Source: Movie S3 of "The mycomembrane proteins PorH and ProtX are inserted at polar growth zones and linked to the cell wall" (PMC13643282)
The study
C. glutamicum has a peptidoglycan and arabinogalactan cell wall surrounded by an outer membrane of mycolic acids, the mycomembrane. The authors study how proteins of this membrane, including the small porin PorH, are assembled and how they behave there.

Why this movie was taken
It is a fluorescence recovery after photobleaching (FRAP) test. Live cells lacking native porH make ALFA-tagged PorH from an IPTG-inducible promoter. Three panels show the same field: MM (red, 6-TMR-Tre, mycomembrane glycolipid), PG (blue, HADA, peptidoglycan) and PorH (green, Atto488 anti-ALFA nanobody, which labels surface-exposed tag). Cells lie on an agarose pad under a confocal microscope. Spots of about 250 nm, on poles or side walls, were bleached with 405, 488 and 561 nm lasers. Three examples, numbered top left, play one after another; the printed clock runs from 0 s in the first example and reads 64 s at the end of the third, with frames 2 s apart according to the methods. Scale bar 2 µm.

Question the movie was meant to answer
After a small spot is bleached, does the fluorescence of each label change there over about one minute, and how do the three labels compare?

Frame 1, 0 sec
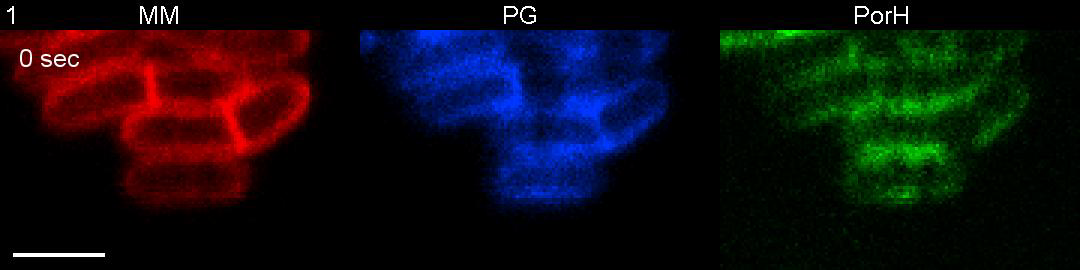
These are rod-shaped *C. glutamicum* cells packed in a microcolony, each enclosed by a layered envelope. Peptidoglycan is a covalently crosslinked mesh, bound through arabinogalactan to mycolic acids. Free trehalose glycolipids complete the outer membrane, and PorH sits in it; in other work PorH pairs with PorA to form a channel. New wall in this species is inserted mainly at poles and septa. Mycolyltransferases load 6-TMR-Tre into the glycolipids, HADA enters peptidoglycan, and the nanobody reports only PorH exposed at the surface.

Bleaching a small spot will test lateral mobility. Refilling within a minute would mean intact molecules move in from beside it, whereas a lasting gap would mean they are held in place. HADA should serve as the immobile reference, since a crosslinked polymer cannot flow.

At 0 s the glycolipid outlines whole cells, strongest where neighbours abut and two membranes probably overlap. Peptidoglycan label is uneven, strong at some poles and contacts. PorH is patchy, concentrated along side walls and weak at end-to-end junctions where glycolipid is bright; either newer poles hold little PorH or the nanobody cannot reach them. No gap shared by all three labels is evident, so I read this as the starting state, though uneven HADA makes that tentative.

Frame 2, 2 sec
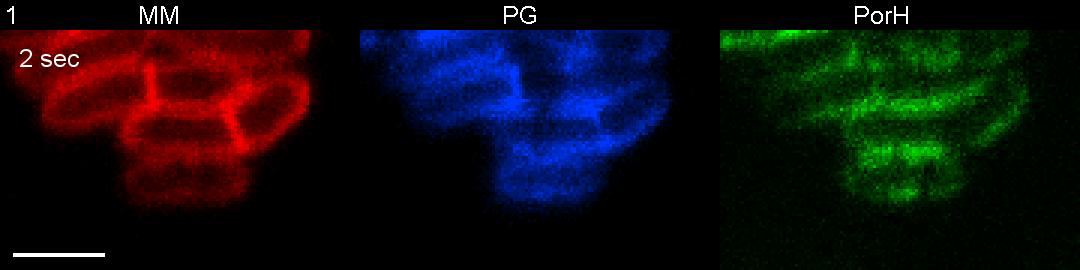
The envelope is still in its starting state. All three labels keep the pattern they had at 0 s, their brightness agrees within a few per cent, and the cells have not moved. The small notch in the peptidoglycan label on the wall shared by the two outermost cells, and the grainier PorH band beside it, are scan flicker and not a bleach: growth or hydrolysis would not remove crosslinked wall so locally in 2 s, and the total signal there is unchanged.

These two frames therefore set the baseline for each cell. The outermost cell already carries less mycomembrane glycolipid label, about half that of a well-labelled cell at the other side of the colony edge, although it touches a brighter neighbour. It probably took up less 6-TMR-Tre, so any later loss or gain in this cell has to be judged against its own start and not against its neighbours.

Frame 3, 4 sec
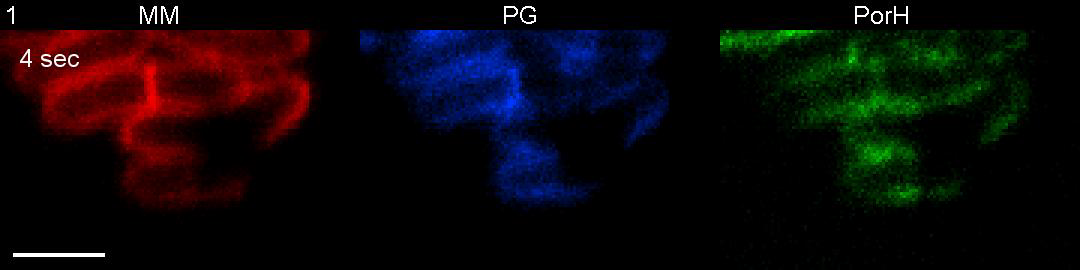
The envelope has now been bleached: all three labels vanish together from one patch where the outermost cell, the cell above it and the pole of their neighbour meet. Glycolipid, peptidoglycan and PorH sit in different layers, and the surrounding walls keep their positions, so the lasers destroyed fluorophores and the envelope was not torn away.

The dark patch spans about 1.7 µm, well beyond the nominal 250 nm, probably because light spread around the focus. Each affected cell keeps label on its far end or opposite wall. Because neighbouring cells do not share a continuous mycomembrane, refilling should draw mainly on these same-cell reserves. No label has visibly refilled the centre yet, so even the glycolipid did not mix across this distance before the image was taken. HADA also dims outside the patch, and the PorH panel is darker everywhere including the empty background, so recovery must be judged against unbleached walls.

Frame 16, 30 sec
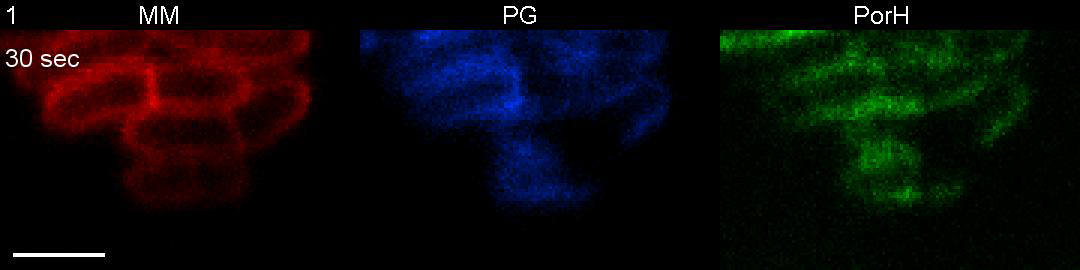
The mycomembrane glycolipid is refilling the bleached area by sideways movement, while peptidoglycan and PorH stay largely in place. Faint glycolipid returns by 8 to 12 s, and by about 22 to 30 s it again traces the missing walls and poles. In the outermost cell the unbleached end drains as the bleached end gains: the ratio between them falls from about 2.7 at 6 s to 1.6 at 30 s, so mixing is well under way but not complete. This suggests a fixed pool being shared out; new labelling should not drain the unbleached end. That cell was already dimmer than its neighbours before the bleach, so its dimness alone proves nothing. More telling, its total holds at about 0.3 of an unbleached cell's from 4 to 30 s, so little glycolipid enters from the brighter cell it touches.

HADA keeps its gap, as expected for a crosslinked mesh. PorH also keeps a gap with nearly the same edges, and its band on the far wall of the neighbouring cell has not spread around the pole. A small rise between 4 and 6 s lifts the empty background too, so it is not recovery. PorH therefore does not travel with the fluid glycolipid, though both belong to the mycomembrane. It is probably tethered to the underlying wall or held in large assemblies; these frames cannot say which.

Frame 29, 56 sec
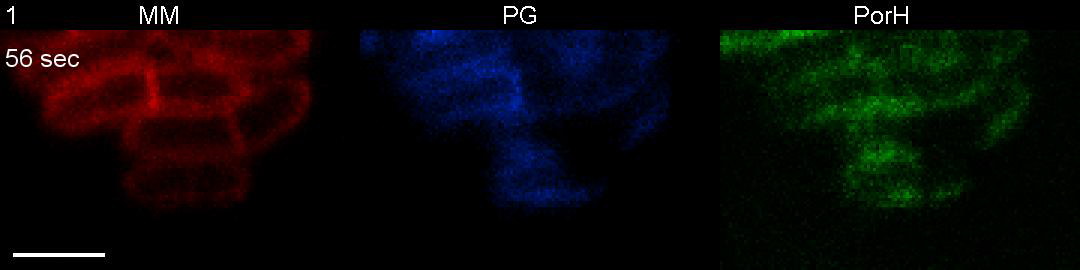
The mycomembrane glycolipid has largely finished redistributing within each bleached cell. In the outermost cell the bleached end has kept gaining slightly while the unbleached end lost about a quarter of its label since 30 s, so the two ends now match and no gradient remains. Over the same time the cell's total has stayed near 0.3 of an unbleached cell's. A leak from its brighter neighbour would have raised that share, so glycolipid mixes within one cell's membrane but does not pass readily between touching cells.

Peptidoglycan and PorH still do not refill. HADA fades gradually even at the unbleached pole of a neighbouring cell, probably from repeated imaging, since wall turnover would be slower and less uniform. Its gap therefore loses contrast because the surroundings dim. PorH keeps its gap and its separate bands, including the short remnant on the outermost cell's outer side wall, without visible spreading. About 50 s after bleaching, PorH thus behaves like the crosslinked wall, in a membrane whose lipids clearly flow; a small mobile fraction could still be lost in the grain.

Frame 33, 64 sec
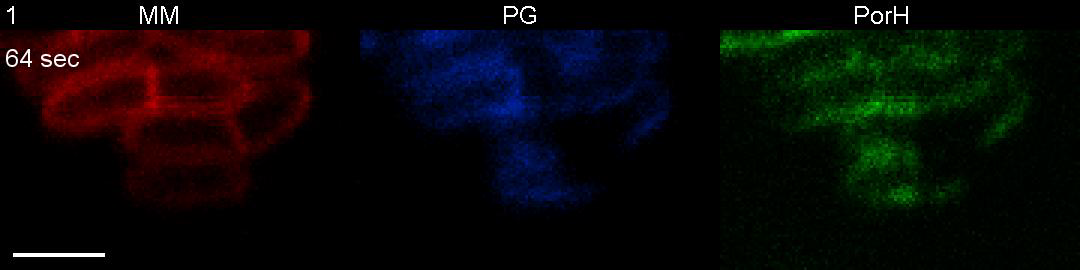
The envelope has reached a steady pattern in this cell group, with no new redistribution over the last 8 s. The glycolipid outlines remain closed, and the outermost cell, already the dimmest before the bleach, fades in step with unbleached cells. Supply from its brighter neighbour would have raised its share, so this again fits one shared pool per cell, slowly bleached by imaging.

Peptidoglycan and PorH keep their gaps to the end of the minute. The outermost cell's short PorH remnant flickers but does not lengthen. The brighter streaks along the side wall above appear in all three labels at once, so they are a recording fault and not PorH recovery. The persistent gap also argues against substantial rebinding of free nanobody or arrival of new PorH.

Glycolipid evened out along the outermost cell, nearly 3 µm long, with a time constant of roughly 30 s, which suggests a diffusion coefficient of a few hundredths of a µm²/s, so the membrane path was open. PorH's confinement therefore probably reflects anchoring or large assemblies, which this movie cannot separate.

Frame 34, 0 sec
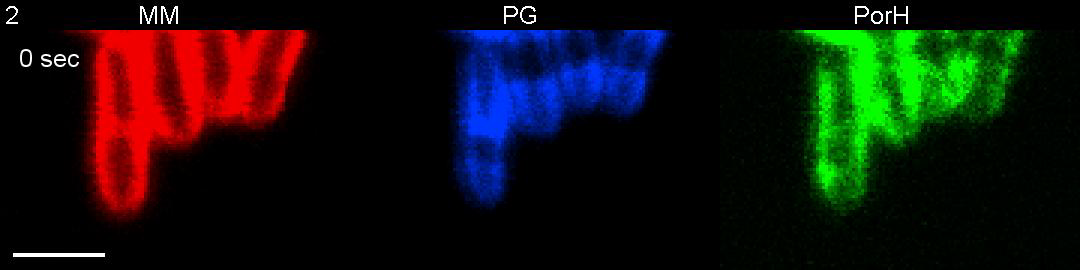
The movie has moved to a second group of cells, so the jump in brightness is a fresh, apparently unbleached starting state and not recovery. These rods lie side by side at the colony edge, with one cell projecting beyond its neighbours. The mycomembrane glycolipid encloses them with no obvious gap, though it is nearly saturated and small losses could be hidden.

The projecting cell meets the cell behind it at a junction rich in peptidoglycan label, probably a septum or a recently divided pair of poles. Neighbouring cells also carry strong HADA near their tips, consistent with polar wall insertion. PorH instead follows the side walls, with a stronger patch near the free end but little across the junction. This repeats the first group's pattern, and again cannot separate absence of PorH from poor nanobody access. If the junction is an unfinished septum, the two compartments may still share an outer membrane, so bleaching near it could draw glycolipid from both.

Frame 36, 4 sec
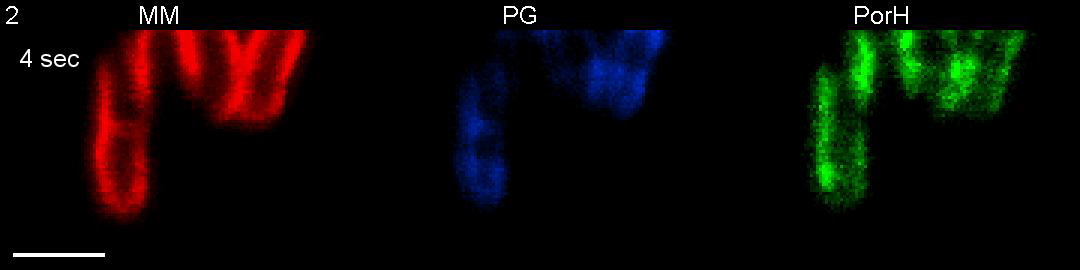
The envelope has been bleached between 2 and 4 s, with all three labels lost together from the neighbouring cell's pole and the facing flank of the projecting chain, near its junction. The rear cell has also lost label toward its far end, from a second spot or from spread light. The surviving walls keep their positions, so fluorophores were destroyed and the cells were not displaced. HADA dims widely, so its loss is not confined to the target.

The neighbour's pole has no visible glycolipid, so any refill should come from its own remaining side walls. On the chain's flank beside the junction, a faint glycolipid outline persists where PorH and HADA are nearly absent, which could be early refilling or weaker bleaching. The opposite flank keeps glycolipid and a continuous PorH band, a reserve within the same chain. Because the free-end compartment retains more glycolipid than the one behind, later evening-out across the junction would suggest a shared outer membrane.

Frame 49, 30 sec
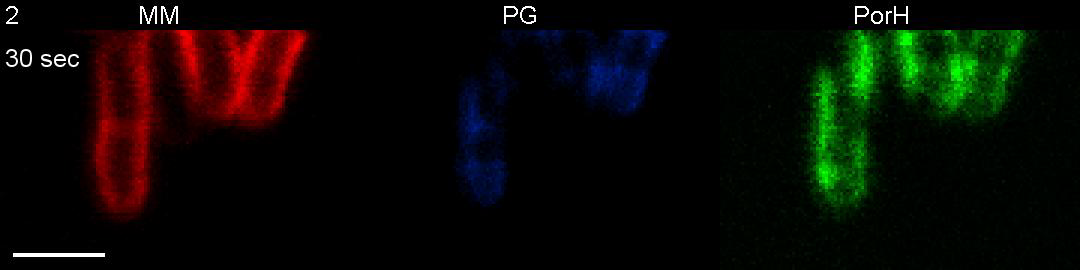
The mycomembrane glycolipid is again spreading sideways within each cell, while peptidoglycan and PorH keep their gaps. In the rear cell of the chain, surviving glycolipid walls dim as the bleached far end and flank fill, mostly by 18 to 22 s, leaving an even outline. The adjacent cell's glycolipid also creeps around its bleached pole, and a fainter trace appears at the pole nearest the chain, probably because that cell kept little reserve.

The free-end compartment also evens out, its two flanks matching by about 20 s, but stays brighter than the rear cell, with a step at their junction. That step first grew to about 1.3-fold as the rear cell drained toward its own far end, and has since eased to about 1.2-fold. Exchange across the junction is therefore slower than mixing inside each compartment, but a shared outer membrane is not ruled out.

HADA keeps its gap and fades overall. PorH and its background brighten together at 6 s, so this is probably a display or detector change. Its dark stretch beside the junction persists and the strong opposite band does not spread across, so PorH again appears held in place beside flowing glycolipid.

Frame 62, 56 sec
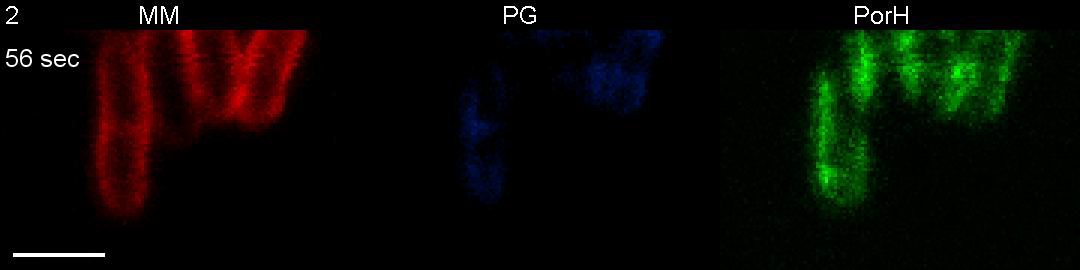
The mycomembrane glycolipid has nearly finished redistributing in most cells. The slower part is the bleached pole nearest the chain, where a faint, rounded outline becomes somewhat clearer by 56 s, while better-supplied neighbouring poles were already closed and now only fade slightly. That cell probably kept little fluorescent glycolipid, so its pole refills dimly from a distant reserve.

Along the chain, the brightness step between free-end and rear compartments has closed steadily, from about 1.2-fold to none, because the free end lost a quarter of its label since 30 s and the rear only a tenth. Fading by imaging should hit both alike, so glycolipid probably passes slowly from the free end into the rear through an outer membrane that still joins them. In other work C. glutamicum daughters snap apart only after septation is complete, when mainly a peripheral ring of envelope joins them (PMC4999543), so such a link is plausible. Late mixing within the rear cell could contribute.

HADA fades everywhere without filling its gaps. PorH still has its weak stretch beside the junction, facing the strong band on the opposite wall, and neither spreads. More than 50 s after bleaching, PorH still shows no visible exchange, even where glycolipid has closed the outline.

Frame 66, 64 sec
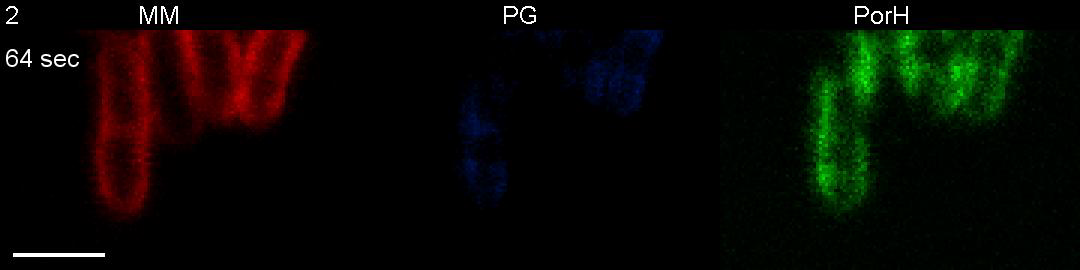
The second group has reached the same end state as the first: glycolipid is mixed within each cell, with no further visible redistribution over these 8 s. The chain's outline stays closed on both sides of the junction, and the neighbouring cell's pole stays faint without gaining brightness. This fits a small fluorescent pool already shared out, rather than a blocked route. The chain's two compartments are now equally bright and stay so, a levelling expected if they share an outer membrane, although a last contribution from mixing inside the rear cell cannot be excluded.

PorH keeps its weak stretch beside the junction. Label further along that flank flickers but does not advance into the gap, and the opposite band keeps its extent. Fluid glycolipid thus surrounds PorH without carrying it along, on walls of a second group of cells. This makes local peculiarity of the first site less likely, but still cannot separate wall anchoring from large assemblies. HADA fades further without refilling, as expected for crosslinked peptidoglycan, though its low signal now makes it a weak reference.

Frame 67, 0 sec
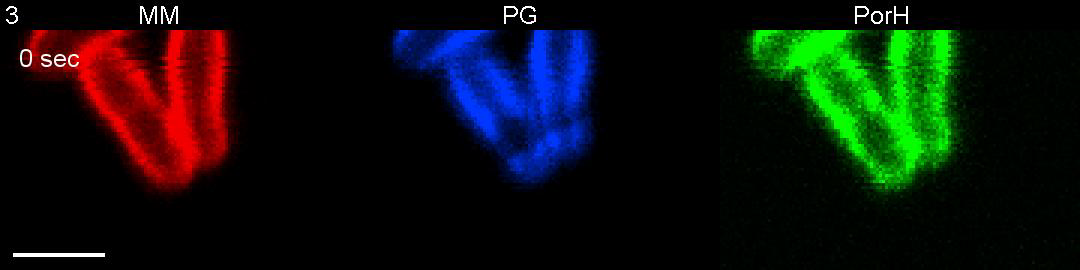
The movie has moved to a third group of cells, again apparently before bleaching, so the strong signal is a new starting state and not recovery. Two rods converge at their free poles, and another cell touches the opposite end of the slanting one. The mycomembrane glycolipid closes around both free poles and is brightest where they touch, probably because two membranes overlap there. A faint glycolipid band also crosses the slanting cell near mid-length, probably a septum or one being formed; the other rod shows no such band.

HADA marks the side walls and bright spots at the tips, with a weaker zone just behind them. Glycolipid and PorH continue through that zone, so the weakness probably reflects uneven peptidoglycan labelling during polar growth and not a bleach spot.

PorH follows the side walls but here also wraps around the slanting cell's free pole, more weakly at the tip. The nanobody can therefore reach PorH at a free pole, and its scarcity at the earlier end-to-end junctions need not apply to all poles. Bleaching here could test PorH mobility on a pole that clearly carries it.

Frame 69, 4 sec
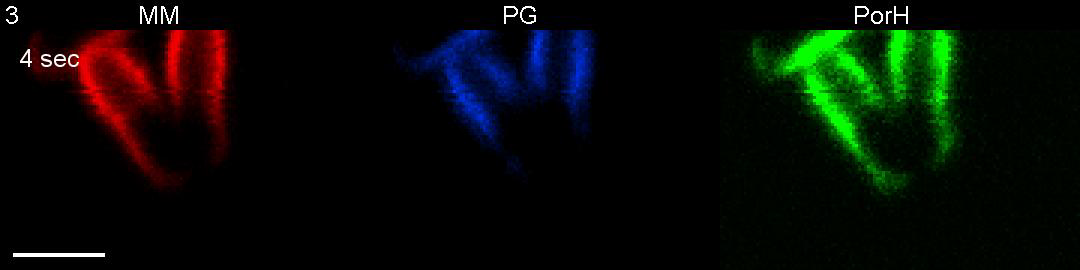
The envelope has been bleached between 2 and 4 s: glycolipid, HADA and PorH disappear together from the facing walls of the two converging cells near their free poles. The gap reaches around part of each pole, while the outer flanks stay in place, so fluorophores were destroyed and the cells were not displaced.

Each cell keeps glycolipid on its outer flank and farther back, giving it a reserve that could flow into the gap from two directions. PorH keeps a remnant curving onto the slanting cell's tip and another along the other cell's outer flank to its pole. These bright edges beside bare membrane make a good test: mobile PorH should creep around the pole, whereas held PorH should stop where it does now.

The cell touching the slanting cell's opposite end also dims in all three labels, from spread light or a second spot. HADA drops almost everywhere and is nearly lost at the poles, which weakens it as a reference there.

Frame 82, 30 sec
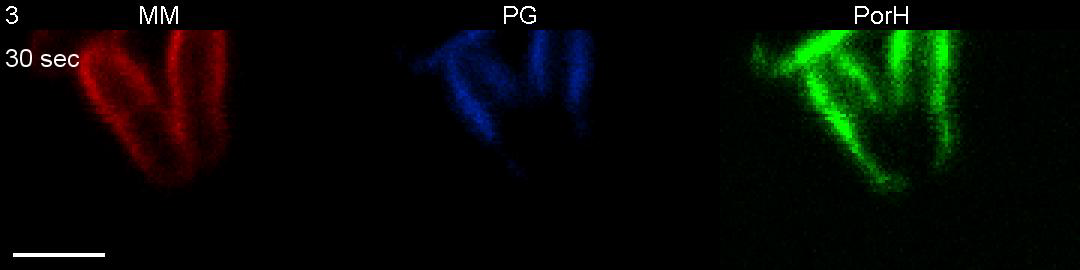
The mycomembrane glycolipid is flowing back around both bleached poles, while PorH stops at the edges it had at 4 s. Along the facing walls, glycolipid extends from the unbleached rear toward the poles by 8 to 12 s, and a dim outline rounds both tips by about 22 to 30 s. The slanting cell's outer flank thins near its tip as early as 8 s, so that flank is probably a donor, in line with a shared pool within each cell.

PorH passes the test set up at 4 s as a held protein: its remnant on the slanting cell's tip does not creep round the pole, its facing-wall edges stay within about 0.1 µm, and the other cell's flank band does not close over its tip. PorH therefore appears immobile at poles as well as side walls, though slight exchange could hide in the grain. HADA also keeps its gap while fading.

The glycolipid band across the slanting cell persists in the place it had before the bleach, which supports a septum or a forming one. The tip side is still only about 0.4 as bright as the rear side, but the other rod, which has no band, has an even dimmer tip, so the band is not a strong barrier.

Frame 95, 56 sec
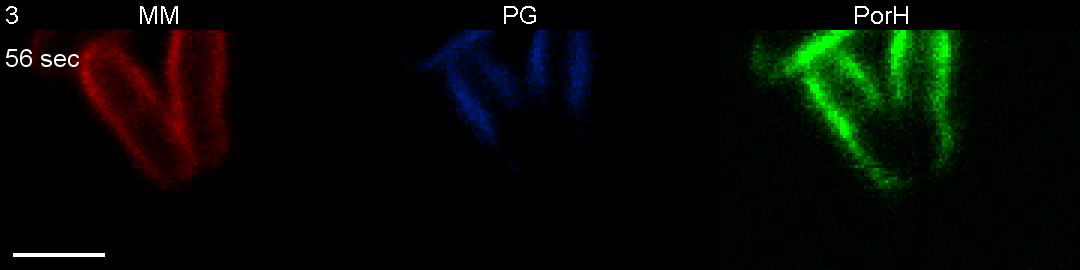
The mycomembrane glycolipid is in the slow, last phase of redistribution within both converging cells. Most of the outline was already traced by 30 s, but the tips were still dim. Since then the other cell's tip has brightened from about a third to half of its rear, and the slanting cell's from about 0.4 to half, as the rear walls lost about a fifth of their label. This slow filling fits flow along the length of the cell from a distant reserve. The facing walls look strongest where the two cells touch, probably because two refilled membranes overlap there, so that brightness need not mean extra recovery.

PorH still ends where it did: the remnant on the slanting cell's tip does not lengthen, its inner-wall band stops short of the gap, and the other cell's flank band does not round its pole. Fluid glycolipid has therefore passed through a pole where PorH remained held for over 50 s. HADA fades without filling its gap.

The glycolipid band across the slanting cell keeps its place and contrast, making a septum or forming one likely, though out-of-focus membrane could look similar. Because glycolipid levels out along this cell about as it does in the rod without a band, the outer membrane probably still runs past it.

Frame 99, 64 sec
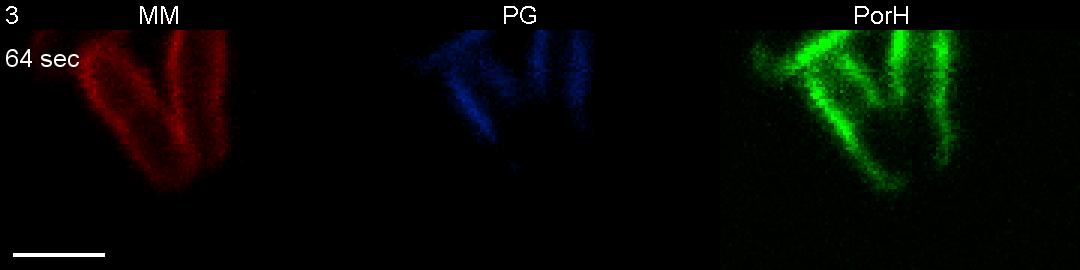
The third group is close to its end state, but its mycomembrane glycolipid has not fully levelled. Both poles remain closed in the glycolipid label and no longer gain brightness, while the rears go on fading. Each tip is about half as bright as its rear, against roughly three quarters before the bleach, so a shallow gradient remains in both cells. The bleach removed more than half the label around these poles, and the remaining reserve lies far back, which probably explains the slower mixing. The band across the slanting cell is still measurable in the same place, so a septum remains the likely reading.

PorH's edges on the slanting cell's tip, the facing walls and the other cell's flank waver with grain and scan faults but do not advance. PorH remains bright beside its gap, making this stronger evidence for immobility than fading HADA gives. The gap regains no more than a few per cent of its starting label relative to unbleached PorH, which for a patch nearly 2 µm wide suggests diffusion at or below roughly 0.0001 µm²/s, about a hundredfold or more below the glycolipid estimate. The nanobody is monovalent, so crosslinking by the label is an unlikely cause; wall anchoring or large assemblies remain possible.

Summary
*C. glutamicum* surrounds a crosslinked peptidoglycan wall with a mycomembrane, where free trehalose glycolipids share the layer with proteins such as PorH. In three cell groups, bleaching between 2 and 4 s removed all three labels from the same side walls and poles without moving the cells. The patch was about 1.6 to 2 µm wide.

The mycomembrane glycolipid then flowed back from unbleached parts of the same cells. Faint outlines returned by about 8 to 12 s and most were continuous by 22 to 30 s, while donor regions thinned. Levelling along whole cells took longer: the two ends of example 1's outermost cell matched only by about 56 s, and the tips in example 3 were still about half as bright as their rears at 64 s, against roughly three quarters before the bleach. These rates suggest diffusion of a few hundredths of a µm²/s.

Peptidoglycan and PorH kept their gaps to 64 s. HADA faded everywhere, whereas PorH stayed bright beside its gap with edges that did not advance. Lipid thus flowed around PorH, which is probably anchored to the wall or held in large assemblies.

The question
Yes for the glycolipid; no visible recovery for peptidoglycan or PorH within a minute. The movie answers this clearly in qualitative terms. In example 1, the outermost cell's outline is closed and even at 56 s, while HADA and PorH still lack the bleached stretch. In example 2, at 30 s, glycolipid lines both flanks of the chain, but PorH remains weak beside the junction. Example 3 is strongest: between 4 and 64 s glycolipid rounds both poles while PorH stops at the same edges. Relative to unbleached label, PorH in the gaps gains no more than about 3% of its starting level once a baseline jump at 6 s in examples 1 and 2 is set aside. Mobile fractions and rates are only partly answered, because grain, fading, wide bleaching and display changes limit measurement. The cause of PorH's immobility is not answered; in *E. coli*, OmpA stays immobile even without its peptidoglycan-binding domain (PMC3637615), so immobility alone does not prove anchoring.

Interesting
1. Glycolipid pools appear private to each separated cell, but not yet across a septum. Example 1's outermost cell was dim before the bleach and then held about 0.3 of an unbleached cell's label for a minute, despite touching a brighter neighbour. In example 2 the step between the chain's two compartments closed from about 1.3-fold to none, so their outer membrane is probably still shared. Confidence is fairly high in the first and moderate in the second. Bleaching one whole cell, or one side of septa at known division stages, would test when the pools separate.

2. PorH is scarce at several end-to-end junctions but wraps a free pole in example 3. In this study's assembly movie, newly exposed PorH appears at division sites and poles, so neither is closed to PorH or to the nanobody in principle. The scarcity here may reflect when PorH was labelled, or contact blocking the nanobody. Confidence is moderate in the pattern and low in the cause. Tracking pole age, and comparing with a tag that needs no nanobody, would separate these.

3. PorH patches and edges persist. If PorH cannot spread, its map may record where it was inserted, and new poles would need fresh delivery. This study's dilution movie supports this: for at least an hour of growth, labelled PorH and HADA stay in mid-cell zones while growing poles lack both, and glycolipid still surrounds whole cells. Two-colour nanobody pulse-chase over a generation, with PorH induction switched off, would test it directly.

